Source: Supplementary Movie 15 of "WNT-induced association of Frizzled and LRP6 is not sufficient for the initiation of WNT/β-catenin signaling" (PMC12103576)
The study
The authors examine how the WNT receptor Frizzled 5 (FZD5) and its co-receptor LRP6 behave at the cell surface when WNT proteins are added, and how this relates to WNT/β-catenin signalling. They use energy-transfer assays, signalling readouts and single-molecule imaging.

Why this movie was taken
It belongs to a set using LRP6-5A, a mutant lacking the phosphorylation sites in its C-terminal tail, filmed untreated and at early and late times after WNT-3A. This is the early condition: 100 nM WNT-3A, within 10 min of addition. Living CHO-K1 cells carry SNAP-FZD5 (SiR-647 dye, magenta) and Halo-LRP6-5A (R110 dye, green) at low density; overlap of the two colours appears white. Imaging is two-colour TIRF at 37 °C, in one merged panel. Images were acquired every 33 ms, and playback is described as real time; the file has 100 frames, with no printed clock, so its exact time span is unsure. Scale bar 10 µm.

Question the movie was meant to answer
How are FZD5 and LRP6-5A molecules distributed, how do they move, and do they overlap, shortly after WNT-3A is added?

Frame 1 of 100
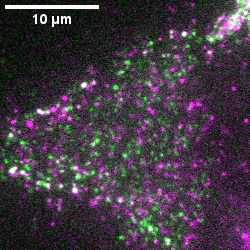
This is the basal plasma membrane of a living CHO-K1 cell, where sparse FZD5 and LRP6-5A are each visible as diffraction-limited spots because TIRF excites only a thin layer above the glass. From other work, WNT-3A inserts its lipid into the Frizzled cysteine-rich domain and contacts LRP6 through another face, bringing the two together. Dishevelled and Axin are then recruited, LRP6's tail is phosphorylated on PPPSPxS motifs, and β-catenin is spared from destruction. LRP6-5A keeps its ectodomain but lacks those phosphosites, so the experiment can separate ligand-driven receptor pairing and slowing from steps that need the phosphorylated tail.

Within 10 min of WNT-3A, most receptors are still dispersed across the membrane as separate FZD5 or LRP6-5A spots. A minority coincide, and the brightest of these lie mainly along the cell margins, with fewer over the central footprint. They probably hold several copies of each receptor, as co-assemblies, or as cargo sharing a clathrin pit or membrane fold; overlap within about 250 nm does not prove binding. The dense mixed signal at one corner is probably a neighbouring cell or stacked membrane, so coincidence there says little. Only motion can show whether overlapping spots travel together.

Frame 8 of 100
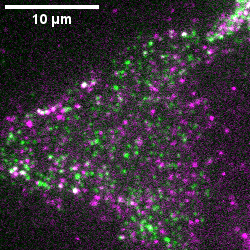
Two mobility classes of receptor are separating. Over seven frame steps, about a quarter second if no frames were dropped, many dim FZD5 and LRP6-5A spots in the central footprint change position or can no longer be matched. That fits Brownian diffusion of single receptors or small oligomers, with bleaching and blinking adding some turnover. The brightest mixed spots along the upper and lower margins hardly move, and both labels stay together in most of them. This persistence argues against chance crossings and favours shared confinement, probably in clathrin structures, adhesion-linked membrane or larger receptor assemblies.

Stability does not require coincidence, because some LRP6-5A-only and FZD5-only spots also hold still. Nor is every overlap fixed: one bright patch at the left margin now resolves into neighbouring mixed and FZD5-rich spots, so it probably held several particles. LRP6-5A can therefore share long-lived sites with FZD5 without its tail phosphosites, but without the untreated movie this cannot be credited to WNT-3A.

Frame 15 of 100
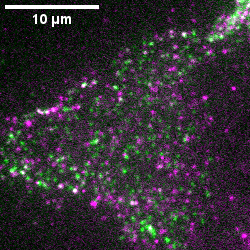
Most mobile receptors keep diffusing, and contacts between FZD5 and LRP6-5A now look like a mixture of stable sharing and brief encounters. In the right-central footprint, a slow, LRP6-5A-rich spot holds its place while an FZD5 particle appears right beside it and, by frame 15, partly overlaps it. This could be a receptor diffusing into a shared confinement zone, WNT-bridged capture, or a chance approach. A few frames cannot separate these, and the spot already carried weak mixed signal earlier.

The brightest mixed spots along both margins stay fixed for another quarter second or so, strengthening the case for shared anchoring. Their composition is less fixed: one lower-margin pair now shows a clearer FZD5-rich neighbour, and part of the left-margin cluster looks richer in LRP6-5A, through local rearrangement, bleaching or blinking. One qualification to my earlier note: FZD5-only spots that stay still beyond the clear cell footprint may be dye or protein stuck to the glass.

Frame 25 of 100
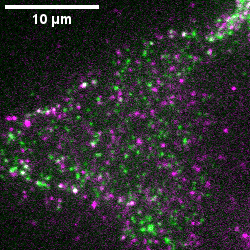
Over these ten frames, about a third of a second if none were dropped, several FZD5–LRP6-5A contacts end while the site beneath them persists. The slow LRP6-5A spot in the right-central footprint, joined by FZD5 earlier, loses its overlap by frame 21 and has barely moved; weaker FZD5 signal returns about 0.4 µm beside it from frame 23. That fits repeated brief visits, or trapping close by, better than lasting capture. In mid-footprint, FZD5 disappears from beside an LRP6-5A spot within two frames, and the LRP6-5A stays put. A left-central LRP6-5A cluster gains an FZD5 overlap only in the last two frames, too recent to call binding.

Imbalance can go either way: the bright spot in the lower lobe dims in FZD5 over the last few frames, too briefly to tell loss from blinking, while a lower-margin pair becomes FZD5-rich. Departure, bleaching and blinking could each explain this. The brightest mixed spots on both margins still hold position and both labels, so durable co-confinement remains a minority state. A stationary FZD5-only spot in the centre shows that FZD5 can also be held without visible LRP6-5A, though unlabelled or bleached partners cannot be excluded.

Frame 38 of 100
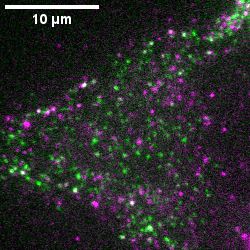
Immobile receptors in the central footprint mostly stay in separate pools. Several LRP6-5A spots and two FZD5 spots hold position for about 0.4 s, if frames were not dropped, while dimmer neighbours come and go as expected for diffusion plus blinking. One central FZD5 spot and an LRP6-5A spot sit only about 1 µm apart without converging, so each is probably held locally, perhaps by a clathrin structure, cortical actin or unlabelled partners. LRP6-5A needs no visible FZD5, nor its tail phosphosites, to be held this way.

A third FZD5 spot, held until frame 29, stretches at frame 30, is brightest about 0.4 µm away at frame 31 and is gone by frame 34. That favours release from its site into faster diffusion, with bleaching less likely. The FZD5 overlap on the left-central LRP6-5A cluster also ends, after about a third of a second.

Margin sites exchange label in both directions. Two lower-left mixed sites lose most of their FZD5 by frames 36–37, one of them in two steps, while LRP6-5A stays. An upper-margin site fades in FZD5 over frames 27–33, then its FZD5 nearly doubles at frame 36 over steady LRP6-5A. Such steps fit single receptors or dyes leaving, arriving or blinking. At the lower margin, an FZD5-rich pair becomes one compact mixed spot by frame 34.

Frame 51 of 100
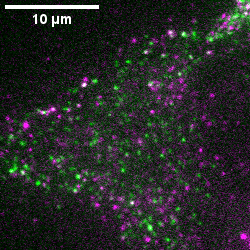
Shared confinement of FZD5 and LRP6-5A outlasts the turnover around it. The compact mixed spot near the lower margin holds position and both labels for another 0.4 s, if no frames were dropped, while dim neighbours change. Its label balance fluctuates, which probably reflects blinking, noise or receptor exchange, but its persistence makes a chance crossing less likely still. The brightest mixed site further left on that margin also stays put, but its FZD5 signal falls by about 40% within one frame, at frame 42, while LRP6-5A remains strong. This fits bleaching or departure of some FZD5 from a site holding several copies.

Proximity does not simply lead to merging. At the upper-left margin, an FZD5 spot becomes clear by frame 45 about half a micrometre from a stationary mixed site and stays resolved from it. Another FZD5 spot, intermittent at first, settles under 2 µm from the lower mixed spot without joining it. Neighbouring membrane sites probably retain receptors independently.

In mid-footprint, one stationary LRP6-5A spot stays free of FZD5, while another carries weak, fluctuating FZD5 overlap throughout, too faint to establish pairing. There is no general shift toward coincidence, so mixed sites remain a minority.

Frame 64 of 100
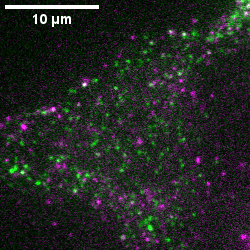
The shared FZD5–LRP6-5A site near the lower margin is weakening without leaving. Over about 0.4 s, if no frames were dropped, it dims in both labels and looks briefly elongated at frame 62, but a weak mixed signal stays in place. Bleaching, partner loss, or the site moving deeper into the evanescent field, as in early endocytosis, could each explain this.

Several mixed sites on the upper margin keep both labels, whereas part of the left-margin cluster becomes richer in LRP6-5A. In mid-footprint, one held LRP6-5A spot overlaps FZD5 around frames 53–55, then is LRP6-5A-dominated from frame 57, another brief encounter. A neighbouring LRP6-5A spot stays FZD5-free, and the other keeps only weak overlap.

A bright FZD5 particle at the left creeps about 0.3 µm, so some slow receptors may sit in drifting clusters or vesicles. My "settled" FZD5 spot near the lower mixed site is gone, so its retention was temporary or its dye failed.

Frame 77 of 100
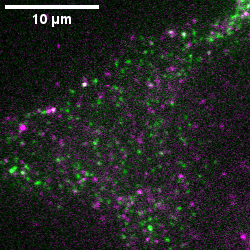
Immobilisation of FZD5 is a state receptors enter and leave. In the right-central footprint, an FZD5 spot appears by frame 68 and then stays put through frame 77, about 0.3 s if no frames were dropped. No approach path can be followed, so it may be a receptor captured at a confining site, one delivered to the surface, or a dye that stopped blinking. An FZD5 spot nearer the right edge does the reverse, bright until frame 68 and faint by frame 70. The central FZD5 spot dims by about a third at frame 75 without moving, as if one of several dyes had bleached or one receptor had left, while its LRP6-5A neighbour about 1 µm away remains. They have not converged.

Mixed sites lose either label. One in the left-margin cluster has lost most of its FZD5 by frame 65 and keeps LRP6-5A, whereas the brightest lower-margin site now dims in LRP6-5A while its FZD5 holds. In mid-footprint, a held LRP6-5A spot gains weak FZD5 overlap only in the latest frame, too briefly to suggest pairing. The brightest upper-margin sites keep both labels and position. The left FZD5 particle has moved slightly further while they stay fixed, which argues against stage drift. Lasting co-confinement remains a minority state.

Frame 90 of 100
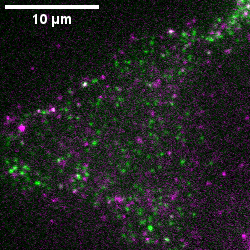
Retention of FZD5 proves finite even at sites that looked settled. The right-central FZD5 spot that appeared around frame 68 holds until about frame 80, stretches over frames 81–84, and leaves only a dimmer spot 0.3–0.4 µm away that is almost gone by frame 90. It was held for roughly 0.4 s if no frames were dropped. Spreading before fading favours release into faster diffusion, though bleaching may contribute. The central FZD5 spot instead stays lit at its reduced level, and FZD5 appears at a new site about 1.4 µm from it at frame 78, weakening there after frame 83.

Shared sites also decay: one of the brightest upper-margin spots loses about half its FZD5 at frame 81, while its LRP6-5A stays bright and then dims by about a third over frames 84–88. Unless display saturation hid earlier LRP6-5A loss, this sequence fits separate departures or bleaching better than the whole site sinking from the surface at once. Other marginal sites keep both labels.

In mid-footprint, the FZD5 overlap on a held LRP6-5A spot is lost by frame 81. An FZD5 spot visible nearby at frame 90 remains resolved from it. In the lower footprint, an FZD5-rich patch persists and broadens to about a micrometre, probably several receptors in one confining domain.

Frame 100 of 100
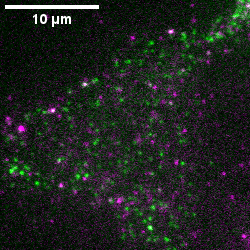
The membrane ends much as it began: most FZD5 and LRP6-5A stay separate, and a small set of marginal sites keeps both labels in place. The lower-footprint FZD5-rich patch sharpens by frame 98 into a compact FZD5 spot and a mixed spot about 1 µm away. My single-domain reading therefore weakens; two neighbouring confinement sites, with mobile receptors between them, now seem likelier.

FZD5 returns to places it occupied before. The site about 1.4 µm from the central spot brightens again at frame 92, within a pixel of where it shone from frame 78, and is faint by frame 100. At the lower-left margin, a site that lost its FZD5 by frame 37 shows bright FZD5 again from frame 95, flickering, at its original position beside weak LRP6-5A. Recapture by a lasting trap or recovery of a blinking dye could each do this. FZD5 overlap on an LRP6-5A spot in the left-central cluster flickers, then is absent from frame 95, while an adjacent FZD5 spot stays resolved from it.

Across the roughly three seconds implied by 33 ms frames, LRP6-5A can be confined and share sites with FZD5 without its tail phosphosites. In the study's untreated LRP6-5A cell, overlap stays close to chance, which suggests that WNT-3A promotes the sharing, though one cell per condition is little evidence. Stable binding needs tracking.

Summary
WNT-3A can bridge FZD5 to LRP6, which normally leads to LRP6 tail phosphorylation and β-catenin stabilisation. LRP6-5A retains its ectodomain but lacks the phosphosites. The movie samples about 3.3 s within the first 10 min of WNT-3A, if no frames were dropped; it shows receptor behaviour at the surface, not signalling.

Throughout, most FZD5 and LRP6-5A molecules remain separate. Many dim spots move or become unmatchable between frames, as expected for diffusion, blinking and bleaching, but confinement is common: about 39% of detected FZD5 spots and 53% of LRP6-5A spots are found in the same place half a second later, and fast, blurred receptors are undercounted. Some FZD5 spots stretch or shift as they leave after about 0.4 s (frames 20–34 and 68–90). Some mid-footprint overlaps begin and end within tenths of a second (frames 13–21 and 51–57), yet about half of all overlaps are still in place half a second later. At least eight sites, mostly along the margins, carry both labels for 80 or more of the 100 frames. Footprint signal falls to about 46% for FZD5 and 56% for LRP6-5A, so much turnover is probably bleaching. Mixed sites show no general increase.

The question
Distribution is clear: both receptors are scattered as discrete spots, with brighter, more stable mixed spots concentrated at the margins (frames 1, 15 and 100). Movement is mixed, with mobile dim receptors among confined ones; frames 1–8 show the contrast best, but no diffusion coefficients were measured. Overlap is real but limited: about 23% of FZD5 spots lie within 0.2 µm of an LRP6-5A spot early and 18% late, against 6–8% expected by chance, with the largest excess at the margins.

The study's other movies make this more telling. Overlap is near chance in the untreated LRP6-5A cell and in an untreated β2-adrenergic receptor–LRP6 cell, but clearly above chance with wild-type LRP6 early after WNT-3A and with LRP6-5A at 10–30 min. This suggests that WNT-3A promotes sharing without the tail phosphosites. It rests on one cell per condition, and coincidence still cannot distinguish a WNT-bridged complex from shared confinement. In other work, LRP6's tail binds the AP2 clathrin adaptor [PMC12095580], so some shared sites may be clathrin structures.

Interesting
First, a bright FZD5-only particle near the left margin is still for about ten frames, then travels about 1 µm along a gently curving path by frame 100, near 0.3 µm/s, while neighbouring sites stay fixed. It could be a transport vesicle or a cluster carried by membrane or cortical flow. Movement is certain; the mechanism is a guess. Microtubule and Rab imaging, with nocodazole or actin inhibitors, would test it.

Second, several lower-left mixed sites become LRP6-5A-rich by frames 51–100. FZD5 may leave first, but SiR-647 also fades faster (to 30% against 57% in the neighbouring bright corner), and the brightest LRP6-5A spots are saturated in the display, which can hide their loss. The brightest lower-margin site goes the other way, losing LRP6-5A after frame 68 while FZD5 stays. Confidence in selective FZD5 departure is low. Swapping dyes and measuring bleaching in fixed cells would separate these.

Third, a lower-left margin site is mixed until about frame 27, loses FZD5 in steps by frame 37, then shows bright FZD5 again from frame 95 at the same position to within a pixel. Receptors may revisit a lasting trap, though blinking could explain it. Confidence is low to moderate. Clathrin or adhesion markers with long single-particle tracking would test it.

